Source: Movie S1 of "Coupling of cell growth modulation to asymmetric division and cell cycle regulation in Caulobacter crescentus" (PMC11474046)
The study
The authors use timelapse microscopy of single bacteria to measure cell growth over the life cycle of C. crescentus. This bacterium divides asymmetrically into a smaller swarmer cell, which has a flagellum and pili at one pole, and a larger stalked cell, which has a thin polar appendage (the stalk) with an adhesive holdfast. A swarmer cell later differentiates into a stalked cell.

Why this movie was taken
It is a representative example of the basic imaging method, in which both kinds of daughter are followed on a soft, watery pad (0.3% agarose with nutrient-rich PYE medium, 30 °C). Wild-type strain CB15N, untreated. Single panel, phase contrast only: cells look dark on a grey background, and there is no fluorescent marker. 100× objective, one image every 1.5 min; the clock printed in the frames runs from 0 to 195 min. Scale bar 2 µm.

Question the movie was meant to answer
How do the swarmer and stalked daughters of a division each behave and change in size on the pad over time, and when do division events occur?

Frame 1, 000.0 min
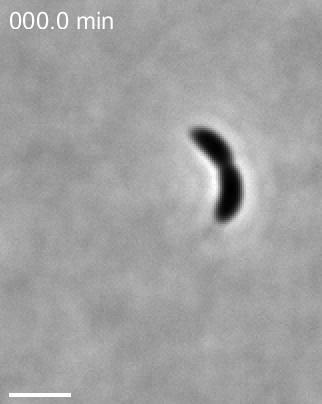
This is a late predivisional Caulobacter cell, one bacterium already building two different daughters. Its curve is known from other work to depend on the crescentin filament along the inner side. The cell is about 3.5 µm long along its arc and is pinched near the middle, where the FtsZ-based division machinery normally drives inward growth of the envelope. The two halves still join at the constriction, so separation is not visibly complete, although phase contrast cannot tell whether the cytoplasms are already sealed off.

The lower half looks slightly longer, and a very faint streak runs from its free pole. That is probably the stalk, which would make this the stalked half and the upper one the future swarmer, but the daughters' behaviour must confirm it. The flagellum and pili are too thin to see here.

In Caulobacter generally, high CtrA activity in the swarmer blocks chromosome replication until it differentiates, while the stalked daughter can start replicating almost at once. The stalked daughter therefore usually divides sooner. The experiment follows both newborns on soft, wet, nutrient-rich agarose, where a swarmer may be able to move, and asks how each one's size changes and when each divides.

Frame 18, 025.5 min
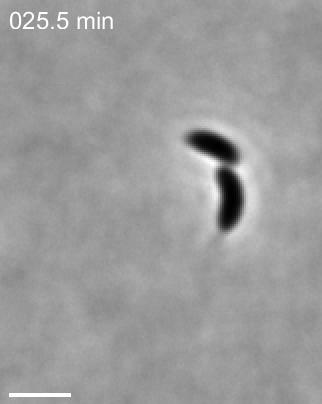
The predivisional cell finishes most of its constriction and becomes hinged at the division site, but its halves are not yet visibly separate. Until about 22 min the waist narrows steadily while both halves lengthen, as expected if FtsZ-guided wall synthesis is building two new poles and the envelope is still growing. Elsewhere, Caulobacter's inner and outer membranes were found to part at different times, so the two halves may already be separate compartments.

Between 22.5 and 24 min the upper half swings about 20° and its new pole slides sideways, while the lower half turns about 8°; both then hold still. The grey link is no fainter after the swing than before it, so this is bending at a weakened joint rather than visible scission. Flagellar rotation could drive it, because in other Caulobacter work the flagellum starts turning a few minutes before separation and bends the predivisional cell (PMC9568603). Release of bending stress at the junction would also fit, and the upper half has not swum off. A faint streak persists at the lower half's old pole, strengthening its identification as the stalked daughter. It is about 2.2 µm long, against roughly 1.9 µm for the presumed swarmer.

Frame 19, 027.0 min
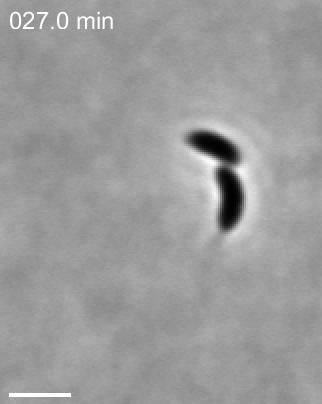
The two halves hold the arrangement they took up after the swing, with no clear change in position, angle or length over these 1.5 min. The presumed swarmer stays bent away from its sister and has not swum off, so its sudden turn was not the start of sustained movement. That slightly favours a one-time release of strain at the junction, although a turning flagellum could still be held back by the pad or by a remaining link.

A grey zone still joins the new poles: a thin envelope tether may persist, or the poles may simply lie too close for phase contrast to resolve. Growth probably continues in both halves, but at the roughly 90 min doubling time typical in PYE, each would add only about 0.02–0.03 µm, too little to see here. The faint streak remains at the lower cell's old pole, consistent with a stalk.

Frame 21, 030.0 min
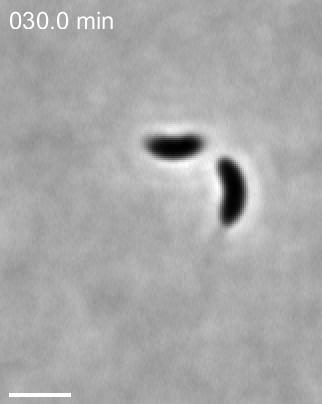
The daughters now separate completely, and the presumed swarmer moves independently. They are already a few tenths of a µm apart at 28.5 min, and by 30 min a clear gap of about 0.6 µm lies between them, so any envelope link has most likely broken. The swarmer's centre has shifted about 1.3 µm away from its sister in two successive steps, and by 28.5 min its curve has reversed to face the opposite way. It has either rolled about its long axis or turned end for end; images 1.5 min apart cannot say which, so its flagellated pole is no longer certain.

Rolling would fit a turning flagellum, because the body counter-rotates, and this continued movement weakens my one-time strain-release idea. Still, the net displacement is tiny beside free swimming at tens of µm per second. The pad probably hinders the cell, and passive drift or Brownian turning remains possible.

The lower daughter shifts only about 0.2 µm and keeps its orientation and polar streak, as expected of the stalked cell, perhaps held by its stalk. Neither cell shows measurable growth.

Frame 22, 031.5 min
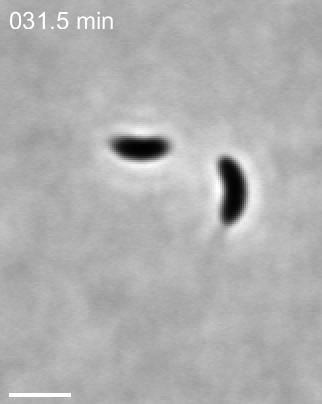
The presumed swarmer keeps moving away from its sister, which strengthens its identification as the motile daughter. Its centre shifts about 1.1 µm, almost exactly along its long axis, and the gap between the cells widens from about 0.6 to 1.6 µm. A second displacement after full separation cannot be recoil from the broken junction. Axial movement fits thrust from a polar flagellum, although retracting pili or liquid flow could also shift the cell, and a cell this size could diffuse this far in 1.5 min. Its unchanged angle and curve direction argue against free tumbling, but any excursions or complete rolls between images would be missed.

The stalked daughter stays within about 0.05 µm of its position, with the faint streak still at its old pole. Pad drift is therefore unlikely, while local flow past an anchored cell remains possible; holdfast adhesion is only a guess. Neither daughter has measurably lengthened.

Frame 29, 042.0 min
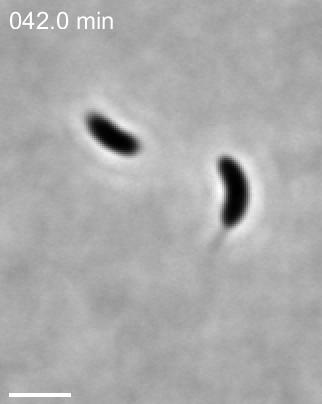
The presumed swarmer is still mobile but now looks strongly restrained, moving in small steps separated by pauses. Over 10.5 min its centre shifts only about 1 µm further from its sister, roughly along its long axis, while its body turns by about 35°. It moves about 0.4 µm by 33 min and again between 39 and 40.5 min; it is nearly still from 34.5 to 36 min and from 40.5 to 42 min. Free Brownian motion would not leave such pauses, so the pad or surface contact probably holds it. Intermittent flagellar thrust or pilus retraction could produce the steps, as could liquid moving in the pad. Its concave side keeps facing the same way relative to its axis, so there is no net roll.

The stalked daughter stays in place, and its polar extension is now clearer, supporting its identity; this may reflect better focus rather than stalk growth. Its body appears about 0.1 µm longer, near the measurement limit, while swarmer growth remains unresolved. Neither cell shows a new constriction.

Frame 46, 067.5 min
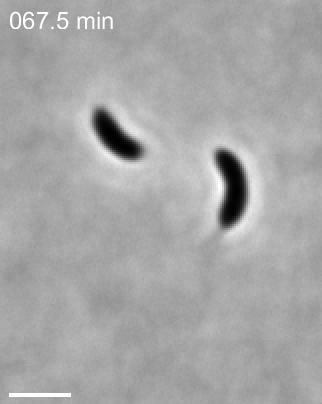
Both daughters now grow measurably, and the presumed swarmer has almost stopped travelling. The stalked cell's end-to-end length rises gradually from about 2.3 to 2.6 µm. Its old pole stays nearly fixed and its new pole moves outward, as expected if the stalk or surface contact holds the old end. This does not locate wall synthesis, which in other Caulobacter work is partly dispersed and partly FtsZ-directed near midcell. Without a constriction yet, it is still elongating; chromosome replication is probably under way but cannot be seen.

The swarmer lengthens from about 2.0 to 2.2 µm, so it is growing even though its cycle normally waits for differentiation. Its outline enlarges by roughly 13%, against about 15% in its sister, a difference too small to rank their growth rates. Its centre shifts about 0.15 µm and its body turns roughly 10°, mostly before 46.5 min and again around 58.5–63 min. Flagellar loss or holdfast attachment during differentiation could explain this quieting, but so could continued trapping by the pad. It shows no definite stalk. The stalked cell's polar extension looks fainter at the end, more likely from focus than stalk loss.

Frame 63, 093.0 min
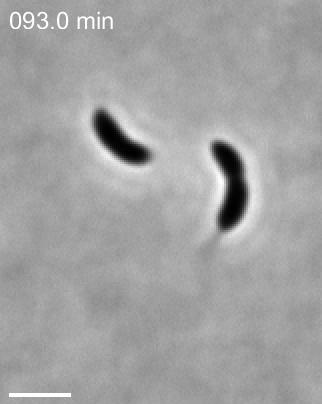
The stalked daughter has moved from elongation into division, while its sister is still only elongating. Its end-to-end length rises from about 2.6 to 3.0 µm. A waist is faintly suggested around 84–88.5 min and clear by 93 min, roughly an hour after it separated from its sister. The waist lies nearer the new pole, leaving compartments of about 1.3 and 1.7 µm. Elsewhere, bipolar MipZ gradients were shown to position FtsZ off-centre this way, so the shorter, stalk-free half is probably the next swarmer. Lengthening continues as the waist forms, so constriction does not halt growth. The stalk-like extension persists, supporting focus as the cause of its earlier fading.

The first swarmer keeps growing, gradually lengthening from about 2.2 to 2.5 µm without a clear waist. Its pole farther from its sister stays nearly fixed while the other advances. Holdfast attachment could explain this, as could pad friction. From about 75–80 min a very faint smudge begins to show some 0.7 µm beyond the fixed pole. It could be a young stalk or holdfast, which would mean differentiation has begun, but it is too faint to decide. The swarmer's lag in constriction fits a delayed start to replication.

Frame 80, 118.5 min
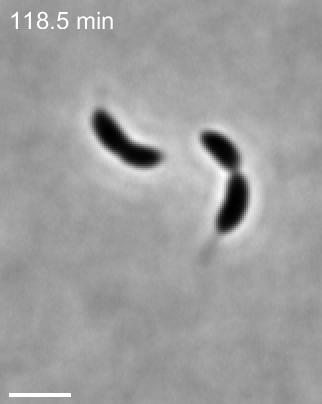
The stalked daughter is nearing the end of its second division while still growing. Its waist narrows gradually to a thin grey bridge as end-to-end length rises from about 3.0 to 3.4 µm. Both compartments lengthen, to roughly 1.6 and 2.0 µm, so septal wall synthesis alone need not explain the growth. The stalk-free half slowly turns about 20°, so the junction bends more as it thins. Flagellar thrust is not needed to explain this gradual turn. A link apparently remains at 118.5 min, about 90 min after the previous separation; cytoplasmic sealing cannot be judged.

The former swarmer lengthens from about 2.5 to 2.8 µm and shows a faint waist by 114–118.5 min. Its sister's waist was equally shallow about 35 min earlier, so the swarmer's delay arises before constriction, as expected if it must differentiate before replicating. The waist probably marks early constriction, although increasing curvature could exaggerate it. It lies nearer the advancing pole, leaving the longer half at the fixed pole. That supports the fixed pole as the old, stalk-bearing end. The faint smudge beyond that pole persists and grows slightly clearer, in keeping with a stalk or holdfast, though no continuous stalk is resolved.

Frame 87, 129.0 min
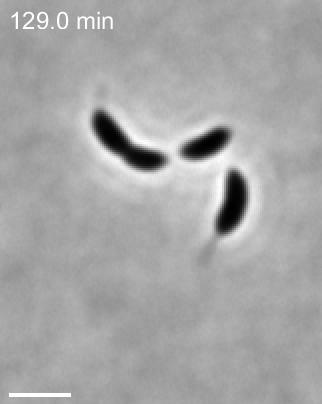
The stalked cell completes its second division, releasing another presumed swarmer while remaining in place itself. A thin link persists through 127.5 min as both halves lengthen slightly, then breaks by 129 min, about 100 min after the first separation. The bridge had looked thin for roughly 10 min, so final envelope scission is abrupt compared with the constriction before it.

Within that last 1.5 min the new swarmer shifts about 0.5 µm and reorients by about 75°, or by 105° the other way, so its old and new poles can no longer be told apart. A newly active flagellum could drive this, as could released strain or Brownian turning; that both stalk-free daughters moved on release favours a difference between daughter types.

The first swarmer lengthens from about 2.8 to 3.0 µm and its waist deepens, confirming true constriction rather than just curvature. The faint smudge about 0.7 µm beyond its fixed pole keeps its place, modestly supporting a stalk or holdfast and hence differentiation.

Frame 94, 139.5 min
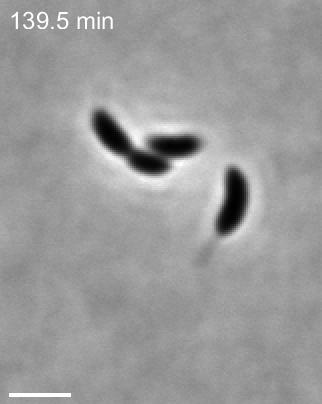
The newest presumed swarmer moves again after a pause, so recoil from its division cannot explain all its mobility. It stays almost in place from 129 to 136.5 min, rocking only slightly, then turns about 20° by 138 min. In the next 1.5 min it shifts roughly 1 µm, mostly along its long axis, and comes to lie against the stalk-free half of the first swarmer's dividing cell. Its curve also changes, suggesting a partial roll. Intermittent flagellar thrust against a restraining pad would fit, as would Brownian escape, pilus retraction or local liquid flow; the other cells hold still, which argues against whole-pad drift.

The first swarmer is now late predivisional: its waist thins to a narrow link as it lengthens from about 3.0 to 3.2 µm, and its stalk-free half tilts slightly. The smudge beyond its fixed pole stays put through 138 min, modestly supporting a stalk or holdfast.

The stalked cell, already in its next cycle, gains about 0.1 µm without a new waist.

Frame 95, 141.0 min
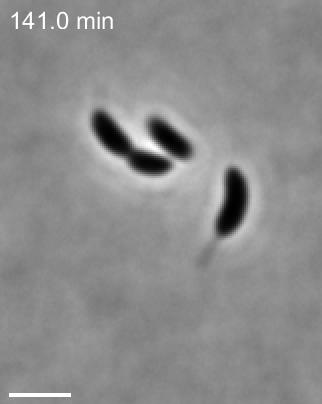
The newest presumed swarmer remains mobile but is still restrained: it pivots instead of travelling. Its body turns about 40° (or 140° the other way, since its poles cannot be told apart), while its centre shifts only about 0.25 µm. Most of its side swings away from the first swarmer's dividing cell, leaving one end close to that cell's stalk-free pole, so the earlier side-by-side contact was not lasting adhesion. Its body also looks straighter, probably because a partial roll has turned its curve out of the image plane.

Intermittent flagellar torque against the pad would fit, but so would hindered Brownian turning. In free liquid, a cell this size would lose its orientation within seconds, so even this turn suggests confinement.

The predivisional cell barely moves as its neighbour swings past, and its halves still appear linked, so separation is not yet visible. The stalked cell and its extension hold position. No growth is measurable over 1.5 min.

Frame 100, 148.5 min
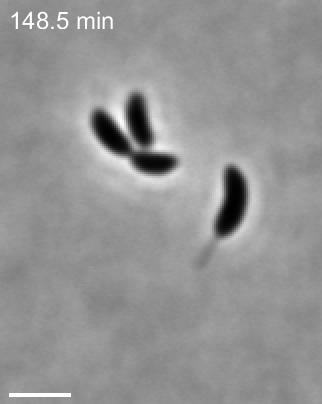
The newest swarmer again waits, then moves abruptly, while the first swarmer's descendant stays on the brink of division. From 141 to 147 min the swarmer turns only about 10°, with one end beside that cell's stalk-free pole. By 148.5 min it has shifted about 1.1 µm, roughly along its starting axis, turned another 25–30°, and brought one end beside the division site. This stop-and-go pattern fits intermittent flagellar thrust against the pad, though escape from a weak contact followed by diffusion or pilus retraction could look similar.

The predivisional cell's stalk-free half tilts about 10°, and its tip shifts 0.2 µm as the swarmer moves. Release from the neighbour or a weakening junction could explain this, as could an active flagellum. The opposite half stays put, and the junction is now barely resolved, so scission is near but unproven. The stalked cell gains perhaps 0.1 µm, still without a clear waist, consistent with elongation before constriction.

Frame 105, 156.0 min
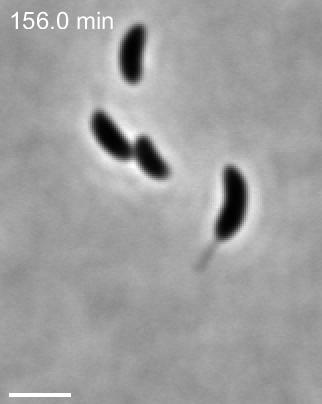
The first swarmer's dividing cell now swings sharply at its division site, but its halves still appear joined. Through 154.5 min they stay aligned about a thin, steady junction. By 156 min the stalk-free half has turned about 50° and its new pole has slid roughly 0.6 µm sideways, while the opposite half stays fixed. A grey zone still spans the new poles and is no fainter than before the swing, so scission is not established. The joint has probably softened, as it seemed to at the first division. In other Caulobacter work, flagellar rotation begins a few minutes before separation and bends the predivisional cell (PMC9568603), so torque from the stalk-free half's flagellum is a good candidate; strain release would also fit. The neighbouring swarmer had already moved away by 154.5 min without disturbing the junction, so contact with it is an unlikely cause. The two halves are again unequal, about 1.6 and 1.9 µm.

The older swarmer swings alongside the fixed half by 150 min, pauses until 153 min, then moves about 2 µm away in two successive steps. That sustained direction favours flagellar thrust, but flow or diffusion remains possible. The stalked cell shows no clear waist.

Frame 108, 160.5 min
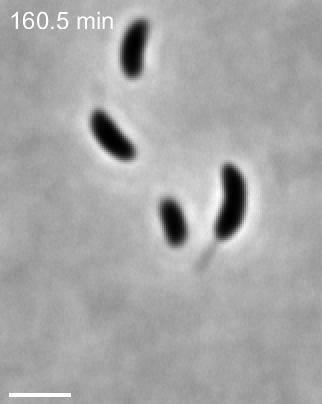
The first swarmer's lineage now separates fully, and its new swarmer moves away while the opposite half stays fixed. Through 159 min the new swarmer pivots back and forth by about 15–25° beside its sister, with a grey zone still between their new poles that thins as they draw apart, as if on a flexible envelope tether. By 160.5 min the gap is about 1.8 µm. The first division showed about the same 4.5 min between swing and clear separation, so a brief hinged stage may be common. Elsewhere, a soft bridge, proposed to be outer membrane, was inferred to join Caulobacter daughters while the flagellum already turned, though free turning on it mostly lasted under 15 s (PMC9568603).

The swarmer covers about 1.6 µm in the last 1.5 min, nearly along its axis. Unless it flipped, its old pole leads, which would fit a flagellum rotating in its pulling direction or polar pili retracting; diffusion is still possible.

Full separation comes about 31 min after the stalked sister's: cycles of roughly 132 and 100 min. The older swarmer creeps only about 0.2 µm, and the stalked cell shows no clear waist.

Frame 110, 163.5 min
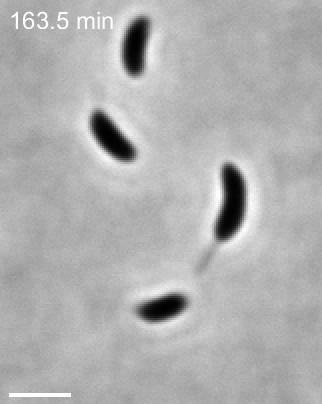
The swarmer just released from the first swarmer's lineage makes the largest single move of the movie so far, then nearly stops. By 162 min its centre has shifted about 2.7 µm, continuing away from its sister roughly along its starting axis, and its body has turned about 90°. Over the next 1.5 min it advances only about 0.3 µm without clearly turning. Thrust from the flagellum followed by recapture on the pad would fit, and directed movement in two successive intervals favours it. Diffusion in a wetter patch could still carry a cell this far. The turn hides which pole is which, so my suggestion that the old pole leads cannot be checked. One end looks tapered, probably because the cell is tilted.

Its sister and the stalked cell hold position, and the stalk stays put as the swarmer passes, arguing against whole-pad drift. The older swarmer shifts only about 0.1 µm. No growth is measurable, and the stalked cell still lacks a clear waist.

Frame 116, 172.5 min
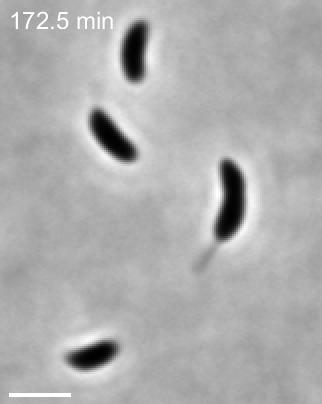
The youngest swarmer again alternates between being held and moving. It stays put until 165 min, shifts about 1.1 µm by 166.5 min and 1.7 µm more by 168 min, then stops, turning only slightly. Both moves follow its axis roughly, carrying it farther from its sister. Its body turns about 40° and then back, looking straighter in between, probably because a partial roll takes the curve out of plane. This fits intermittent flagellar thrust against the pad, although loosely confined diffusion or local flow could give similar steps. Its tapered end looks blunt at 166.5 min, supporting tilt over a fixed shape.

The stalked cell grows from about 2.6 to 2.7 µm, its new pole advancing while its stalked pole stays fixed. Its concave side looks slightly more sharply bent, but constriction is not established, as expected about 43 min after division. The first swarmer's retained daughter stays anchored, and the smudge beyond its old pole holds position in most images, modestly supporting a stalk or holdfast. The older swarmer creeps about 0.2 µm.

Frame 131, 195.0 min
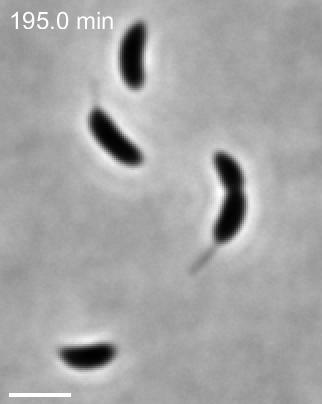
The original stalked cell repeats its division programme: it lengthens from about 2.7 to 3.0 µm while a waist, faint at 180–183 min, becomes clear by 187.5 min and deepens. That onset comes about 55 min after its last separation, close to the previous cycle. The waist again leaves a shorter stalk-free half (about 1.2 against 1.8 µm), which tilts as the junction narrows. The halves remain joined when the movie ends. Its stalk is now a well-defined dark rod of about 1.2 µm.

The first swarmer's retained daughter grows by about 0.2 µm from its free pole. From about 175 min, and most clearly by 189–195 min, a faint streak bridges its fixed pole to the earlier smudge, so a stalk is now the best explanation, strengthening the case that this lineage differentiated.

The older swarmer lengthens from about 2.1 to 2.25 µm while rocking within about 0.3 µm. The youngest swings about 20°, then settles without travelling; its outline hardly enlarges until about 183 min and then begins to grow. That could be slow early swarmer growth, though its changing tilt may hide some. Pad trapping or surface attachment could explain the quieting. Both lack a waist, as expected for swarmers some 65 and 35 min after release.

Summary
Caulobacter divides into unlike daughters: a stalked cell that stays put and can restart its cycle soon, and a swarmer that normally differentiates first. The starting predivisional cell constricts, its swarmer half swings aside between 22.5 and 24 min, and the daughters are apart by 28.5 min. The swarmer moves a few µm, mostly quiets by 42 min and elongates. Its stalked sister elongates almost in place. Its stalked pole nevertheless creeps by about 0.5 µm over the movie while its visible stalk lengthens from roughly 0.95 to 1.25 µm and its tip advances too, so the tip does not look pinned; better focus may contribute. The sister has a clear waist by 93 min and releases a second swarmer at 129 min. The first swarmer shows a faint waist by 114–118.5 min, swings at 156 min and separates fully by 160.5 min. A faint smudge beyond its fixed pole appears around 75–80 min, and a streak joins it to the retained daughter from about 175 min. A stalk is the best explanation, hence probable differentiation before division. By 187.5 min the original stalked cell is clearly constricting again, still joined at 195 min. FtsZ, CtrA and replication presumably order these events but are unseen here.

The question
The movie answers this clearly for division timing and qualitative behaviour, and partly for size. Full separations occur at about 28.5, 129 and 160.5 min, giving cycles near 100 min (stalked) and 132 min (swarmer). The swarmer's constriction lags its sister's by about 35 min at equal waist depth, so its extra time falls before constriction. Frames at 28.5–31.5, 129–156 and 160.5–168 min show newborn swarmers moving while stalked or retained daughters stay nearly fixed. From 31.5 to 93 min the stalked daughter lengthens from about 2.25 to 3.0 µm and the swarmer from about 2.0 to 2.5 µm; their outlines enlarge by about 40% and 33–40%, so relative growth is too similar here to rank. Growth continues through constriction. Second-generation swarmers also lengthen, but the youngest hardly enlarges from 163.5 to 183 min (about 3%, against 7–12% in the other cells), a lag that tilt could exaggerate. Few cells, curvature, tilt and blur prevent a reliable growth law, and flagella, pili and differentiation timing are not directly visible.

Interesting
1. Swarmers pause, then jump 1–3 µm (129–168 min). The pad may trap and release flagellated cells. The pattern is clear, its cause uncertain. Fast imaging of flagellum-less, paralysed-motor and pilus-less mutants would separate thrust, retraction and diffusion.

2. Two of three divisions show a swing about 4.5 min before full separation (24–28.5 and 156–160.5 min), with the link no fainter just after the swing. The flagellum may be bending a softened joint before release: in other Caulobacter work it starts turning a few minutes before separation, and a soft outer-membrane bridge was proposed (PMC9568603). Unresolved touching poles could look the same. My confidence is moderate. Inner- and outer-membrane labels, compartment photobleaching, paralysed-motor mutants and Tol-Pal mutants, in which outer-membrane invagination is defective, would test this.

3. The first two daughters add roughly similar length before dividing, about 1.6 µm each when their products' lengths are summed, despite cycles about 31 min apart. This could reflect added-size control, reported elsewhere in Caulobacter, with the smaller swarmer needing longer to add the same length. My confidence is low: two cells, approximate measurements. Automated arc-length tracking of many lineages could test it, with replication markers showing where the swarmer's extra time falls.

